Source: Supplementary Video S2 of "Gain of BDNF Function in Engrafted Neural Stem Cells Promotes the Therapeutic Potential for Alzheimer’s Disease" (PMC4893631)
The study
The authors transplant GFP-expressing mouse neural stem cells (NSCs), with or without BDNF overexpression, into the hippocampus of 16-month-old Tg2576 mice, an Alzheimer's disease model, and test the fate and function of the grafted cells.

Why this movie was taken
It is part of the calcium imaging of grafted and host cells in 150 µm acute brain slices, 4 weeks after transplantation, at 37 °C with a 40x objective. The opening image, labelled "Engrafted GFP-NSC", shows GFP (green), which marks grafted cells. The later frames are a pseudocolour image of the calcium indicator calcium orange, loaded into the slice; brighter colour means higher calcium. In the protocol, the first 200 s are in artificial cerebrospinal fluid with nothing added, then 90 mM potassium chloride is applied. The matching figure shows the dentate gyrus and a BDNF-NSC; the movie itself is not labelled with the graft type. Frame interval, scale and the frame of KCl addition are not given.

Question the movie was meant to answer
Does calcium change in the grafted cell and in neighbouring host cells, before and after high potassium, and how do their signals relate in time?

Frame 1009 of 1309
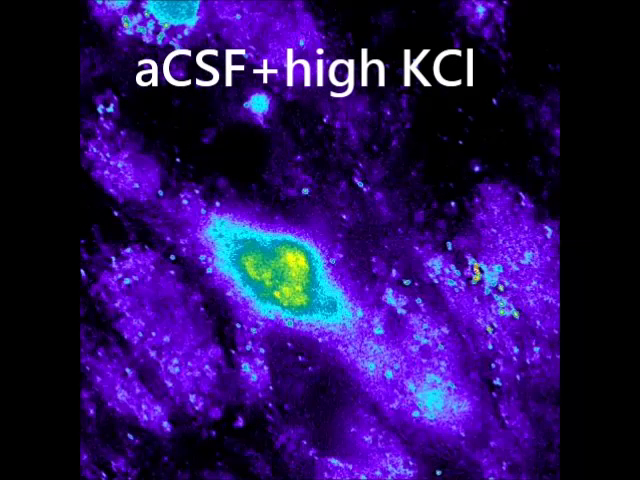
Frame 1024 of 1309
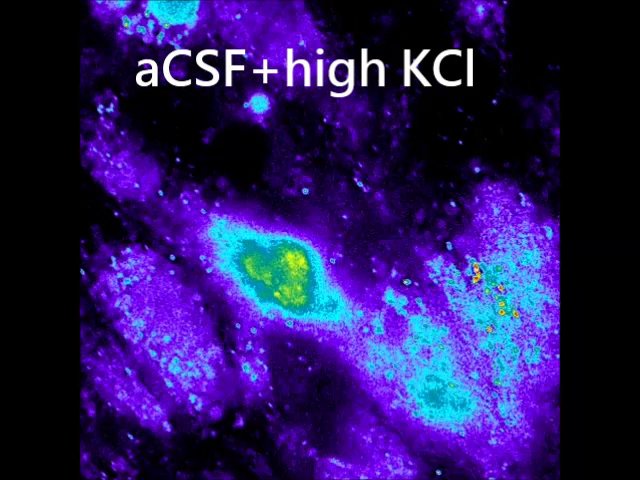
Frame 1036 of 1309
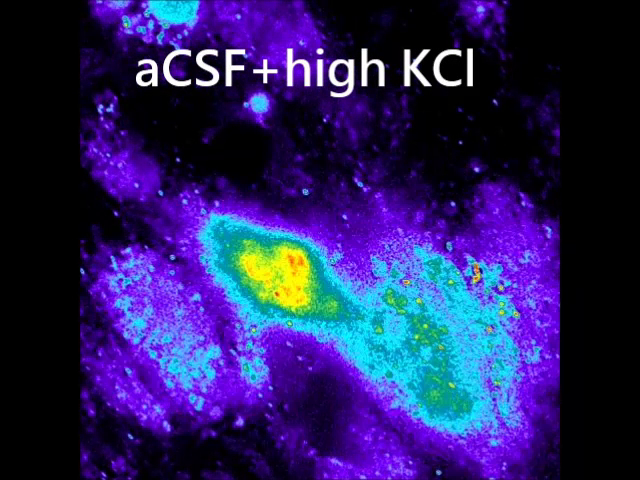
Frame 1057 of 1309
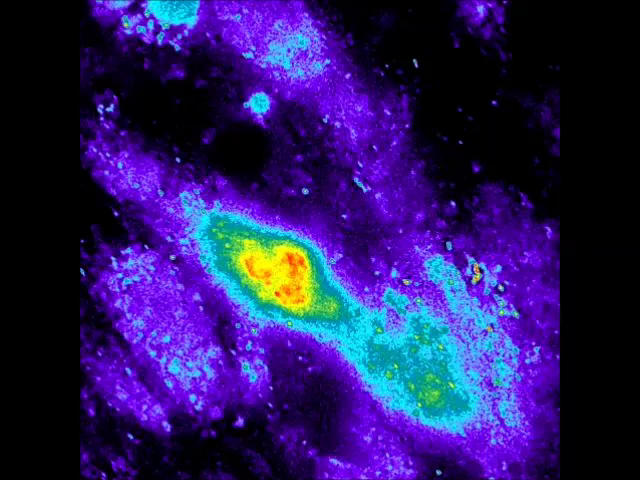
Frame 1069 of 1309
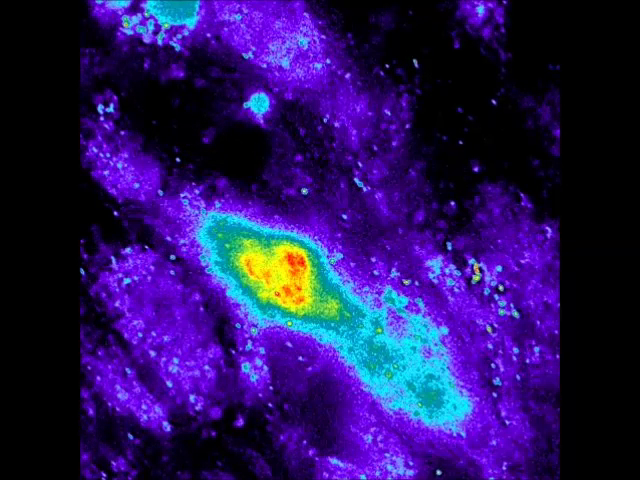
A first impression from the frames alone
High potassium gives staggered, re-entrant calcium episodes that enter the graft from opposite ends, not one shared step. Frames: nothing clearly rises for about 110 frames after the KCl caption. A first sequence then runs cell 3, cell 2 and cell 5, graft soma, cell 6, and returns to rest. A second starts in cell 7 on the other side and reaches the graft soma through its tapered end; cells 5 and 2 now follow the soma, and cell 3 stays quiet. Established: 90 mM potassium should depolarise most exposed cells directly and hold them depolarised while it is present, which tends to inactivate many calcium channels. Inference: uneven potassium arrival could explain one sequence, but a second one from the other side fits better with slow intercellular calcium waves, recurring local potassium or glutamate release, or repeated spreading depolarisation. The order is therefore not a fixed host-to-graft or graft-to-host property.

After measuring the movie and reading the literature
Two staggered calcium rounds, led by different cells
In one recording of one grafted cell and its neighbours, adding high potassium was followed by two separate rounds of staggered calcium rises led by different host cells, both already plotted in the paper, while the idea that signals entered the graft from opposite ends did not hold up firmly.

The first reader's boldest claim, that calcium enters the graft from opposite ends, is not secure, and that comes first. It rests on two episodes in one graft. A test over all GFP-positive points does show reversed order (rho -0.53, then +0.47), but without the right end little remains (-0.20 and +0.12 at half-maximum). In the second episode that end follows cell 2 (r=0.92) and not the soma (0.07), so it may be cell 2 lying over the graft. The left tip is inside the authors' outline but has almost no GFP. Nor does onset grow with distance from the leading cell (5 and 6 followers, p 0.41-0.75), though so few cells make this a weak test.

What does hold is simpler. About 100 movie frames after the potassium caption, cell 3 brightens, then cells 2 and 5, then the soma and cell 4, then cell 6, and the field returns to near its earlier level. In a second round cell 7 leads, the soma follows, and cells 2, 5 and 4 come about 45 frames or more later; cell 6 brightens at the very end, perhaps as a third event. In each round 5 of 6 mapped host cells and the graft respond: cell 7 misses the first and cell 3 the second. So this is not one shared step, and the leader is not fixed.

These rises are local and survive checks for drift, splicing and global brightness. The ripple of the quiet period does not: inert debris shares it (r=0.98 with the field), as it shares the dips of silent cells.

The cause is untested. I favour cell-specific, asynchronous responses to potassium with at most local passing between cells (45%). Slow intercellular waves are close behind (35%): cell 7, left tip and soma light in sequence, and inferred speeds of 2-15 um/s resemble glial waves in PMC3706728. Spreading depolarisation is unlikely, because it would cross this field in a second or two. A second potassium pulse is not excluded, because no perfusion record is given. No wave is seen to circle back, so 're-entrant' should be dropped.

The source paper already plots both rounds in Fig 5c, with cell 3 leading the first and cell 7 the second, and enlarges the first in Fig 5d. Its text speaks of propagating waves and temporal overlap and does not discuss the change of leader in the passages read. What is left is a caution for this single recording: the order in Fig 5d is not a fixed host-to-graft order. The only other movie has no calcium signal, so repetition cannot be tested.

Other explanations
1. Slow intercellular calcium waves (glial or immature-cell type), starting at different places: about 35%. For: contiguous cell 7-tip-soma spread; spread of about 2-15 um/s using the scale bar and an inferred 2 s per image, near the 4.5-8 um/s quoted for induced glial waves in PMC3706728. Against: no distance-onset relation, cell 5 out of line, and no clear direction within the graft once the right end is left out.

2. Uneven potassium arrival or two pulses: about 12%. For: no perfusion log. Against: the field is only about 68 um wide, and silent cells lie beside responders. A second pulse is not excluded.

3. Repeated spreading depolarisation: about 4%. For: potassium can induce it (PMC12540463). Against: at its usual 2-5 mm/min (established knowledge) it would cross the field in about 1-2 s and recruit all cells; here responses take 15 s or more and skip cells.

4. Splice, drift, focus or display scaling for the main events: about 4%. Against: checks. Display or illumination does account for the shared dips and ripple.

Qualification, separate from the above: the right 'end' is overlapping cell 2 (about 65%, raised by r=0.92 with cell 2 against 0.07 with the soma in episode 2). GFP there (30) shows graft is also present.

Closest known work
Nearest: PMC4893631 (source, opened). Same recording, both rounds plotted in Fig 5c; read there as functional integration. What is left as new is only the explicit statement that the leader changes, so Fig 5d should not be read as a fixed order.

PMC3706728 (opened): astrocyte network waves, measured and modelled, at similar speeds, starting at random sites. No graft, no KCl.

PMC3957031 (opened, review): reports Jaderstad 2010, grafted mouse neural stem cells forming functional gap junctions with host cells; passages read give no wave order. Jaderstad 2010 itself not opened.

PMC3390140 (opened, no match for calcium or wave terms): gap-junction coupling of amniotic fluid cells.

PMC12540463 (opened): spreading depolarisation from KCl in slices, by DC recording rather than calcium in single cells.

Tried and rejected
My first version gave waves 55% and called entry from opposite ends convincing on the left. The added test did not support this, and both were lowered. Rejected: splice or reused frames; drift; global brightness as cause of the events. The same correction that leaves cell 3 at 1.02x and cell 7 at 1.01x in their silent rounds detects them in the other round. Cell 7 body and upper cell 6 ROIs overlap the caption, so the cell 7 blob and lower cell 6 were used as checks. Searches gave no closer graft case among titles and openings returned.

